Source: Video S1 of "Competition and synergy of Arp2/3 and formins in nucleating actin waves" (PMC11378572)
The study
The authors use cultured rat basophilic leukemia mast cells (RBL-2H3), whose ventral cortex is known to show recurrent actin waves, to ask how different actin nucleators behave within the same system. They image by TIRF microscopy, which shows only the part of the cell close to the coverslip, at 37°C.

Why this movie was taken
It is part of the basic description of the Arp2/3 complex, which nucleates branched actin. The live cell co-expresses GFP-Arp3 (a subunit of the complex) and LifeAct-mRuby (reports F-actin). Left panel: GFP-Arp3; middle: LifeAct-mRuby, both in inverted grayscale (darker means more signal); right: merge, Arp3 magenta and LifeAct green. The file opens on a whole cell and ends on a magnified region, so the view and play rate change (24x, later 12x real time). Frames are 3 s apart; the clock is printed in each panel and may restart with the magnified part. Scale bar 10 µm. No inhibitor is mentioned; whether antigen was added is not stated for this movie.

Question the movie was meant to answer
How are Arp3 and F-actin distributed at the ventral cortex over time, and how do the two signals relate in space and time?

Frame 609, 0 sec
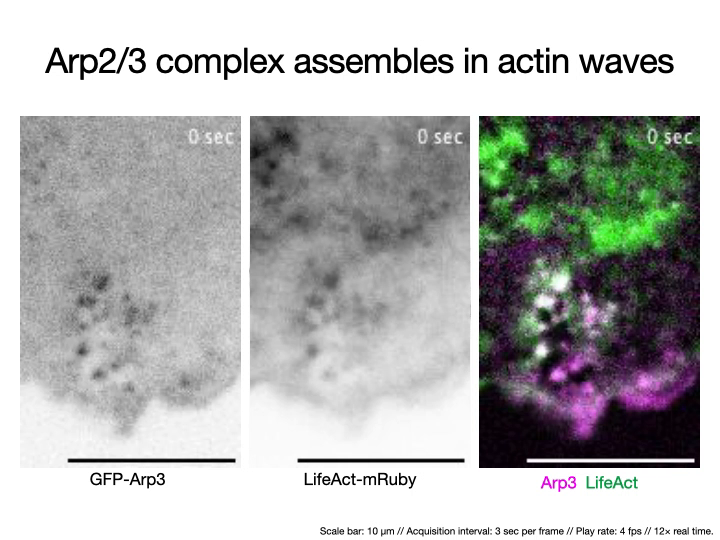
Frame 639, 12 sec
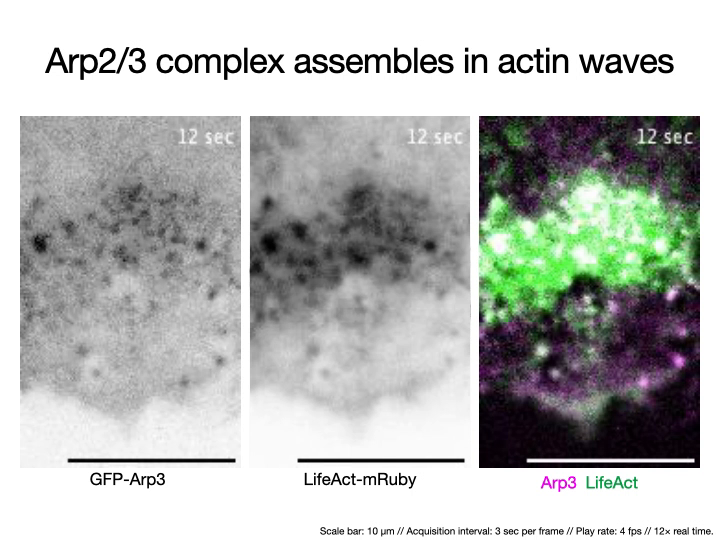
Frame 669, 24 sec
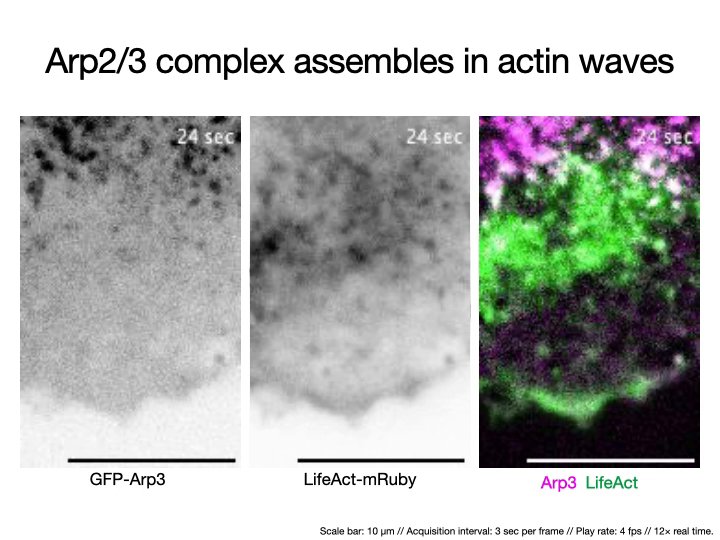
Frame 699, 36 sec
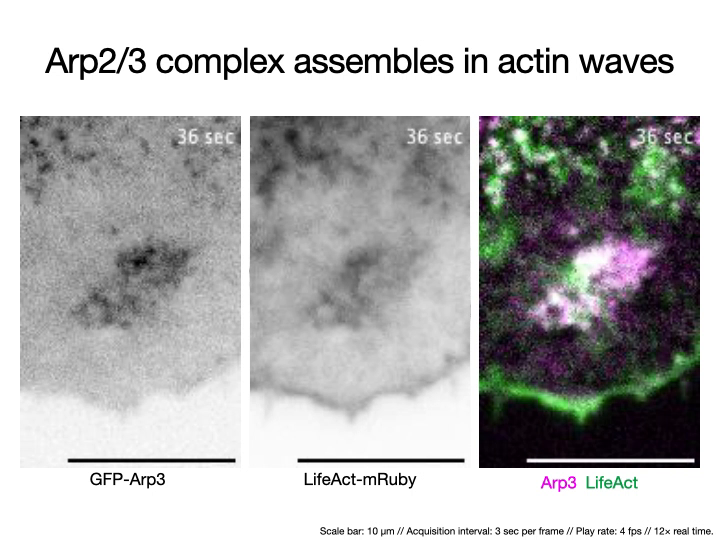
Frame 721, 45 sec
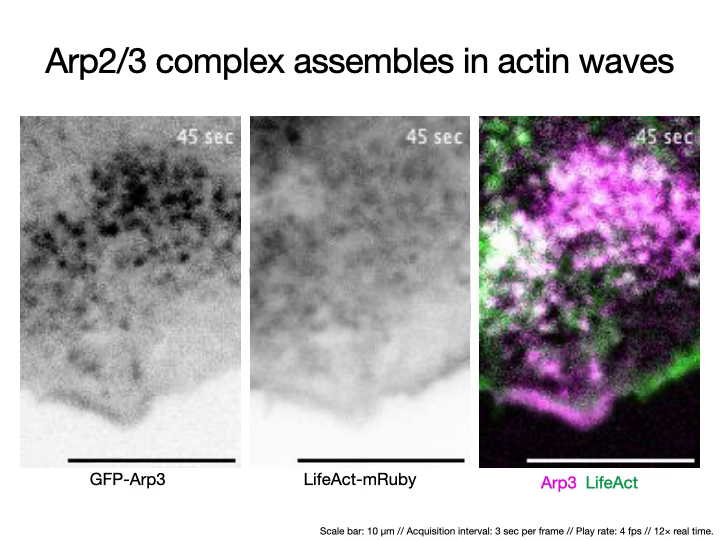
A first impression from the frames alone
The next wave ignites within about 1-2 µm of a notch and punctate rosette left behind the previous wave. Seen: at 6-15 s a notch poor in both signals indents the rear of the band, with a roughly 2 µm cluster of mixed Arp3/LifeAct puncta just toward the margin. The two clusters that ignite at 33 s appear at nearly this position. The notes describe the notch and the ignition separately but do not link them. Inference: a fixed local feature, such as membrane curvature, an invagination, an activator cluster or cortex that escaped the first wave and recovered early, could act as a pacemaker. Only one ignition is seen in the clip.

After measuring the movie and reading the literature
Second actin wave starts near first wave's notch
In one mast cell, one of three later actin waves began within about a micron of a dim gap and ring of dots left by the wave before it, but that cortex had also been among the first to fire, so the marks need not have caused it.

The test that would decide cause, imaging membrane shape or an activator at the notch over many cycles, cannot be run on these data. The test that could be run, whether later waves return to the spot, came out mostly against it: 1 of 3 later starts lies within 1-2 um of the notch, and the others lie 3.5 and 6.3 um away.

What is seen: a wave of Arp2/3 and actin leaves the lower edge of one mast cell, and half a minute later another begins beside a dim notch and a cluster of dots left behind. The magnified clip is the 0-60 s part of the whole-cell recording. The 33-36 s Arp3 outlines sit on notch and rosette, the centroid is 0.6-0.7 um from the notch, and the rise exceeds the 99th percentile of nearby discs.

The likeliest reading is that what fires first clears first, and then fires first again. The rosette was bright at 0-3 s, and rosette and notch rank among the earliest 2-8% of neighbouring cortex in the first wave. The onset maps of the first two waves correlate at 0.62. About half the early-firing cortex lies within 2 um of notch or rosette, so closeness is weak evidence once phase is allowed for.

Several measurements cut against that reading. The order carried over in only 1 of 3 consecutive wave pairs; the other two correlate at 0.24 and 0.03. The 33.5 s interval matches the local median of 33 s, but cortex equally early in the first wave took 36-39 s, so the site was 2-5 s early for its phase. That is one or two frames and partly selection, yet it leaves room for local memory. The notch dips below the later baseline, and the first wave's true start precedes the recording.

Elsewhere, dim spots preceded nearby ignitions 4 times in 93, with 2.0 expected. In two other movies ignitions did not cluster at earlier sites, though those detections were not checked by eye.

In the text read, Figures 1 and 6 and the supplement, the source paper does not discuss where waves begin. A published model of these waves already states that new ones initiate at the original epicentre through residual membrane deformation. What remains new is one event in one cell, consistent with phase order, with that model, or with coincidence. The overlap is shown; its cause is untested.

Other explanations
1. Residual membrane deformation at the old epicentre, as modelled in PMC5762918 (about 18%). For: overlap at 33 s and slightly early firing for its phase. Against: later starts wander. No membrane channel, so it cannot be separated from phase order.
2. Fixed local pacemaker such as curvature or an activator cluster (about 12%). For: overlap; below-baseline notch. Against: 2 of 3 later starts lie 3.5 and 6.3 um away; dim spots elsewhere preceded a nearby ignition 4 times in 93, 2.0 expected (3 of 92 without this case).
3. Chance, or an unlabelled upstream wave arriving from elsewhere (about 15%). At 33 s no Arp3-active region touched the site at the detector's thresholds, but FBP17 and N-WASP lead Arp3 by about 2.7 s and were not imaged here.
4. Drift, splice or repeated data: no sign of it.

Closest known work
Nearest, PMC5762918 (opened at keyword passages): the model for these cortical waves states that new waves initiate at the original epicentre because residual membrane deformation recruits F-BAR. Same: restart at the old centre, local shape memory. Differs: simulation, no Arp3 notch or rosette. Left as new: one observed restart beside an Arp3-poor notch, cause untested.
PMC8479871 (opened at keyword passages): contact-perimeter curvature pins PIP3 spiral centres in Dictyostelium with actin inhibited.
PMC12864879 (abstract only): imposed curvature initiates Cdc42-FBP17-N-WASP clustering in a reconstituted system.
PMC13281794 (opened at keyword passages): central Cdc42 cluster in mitotic mast cells, distinct from the waves.

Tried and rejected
Automatic ignition detection over the main cell: 3 to 8 events depending on threshold; only 3 usable pairs for site clustering, p 0.36-0.72, so no power. Dim spots before ignitions: 4 of 93 against 2.0 expected, tracks not independent. A general claim of phase inheritance in this cell: rejected, since only 1 of 3 consecutive pairs shows it clearly. My earlier wording that there was 'no early recovery' is withdrawn: against equal-phase cortex the site is 2-5 s early. Opened but not measured: cytochalasin Cdc42 movies (other10, other1) and the mDia3 movie (other4).

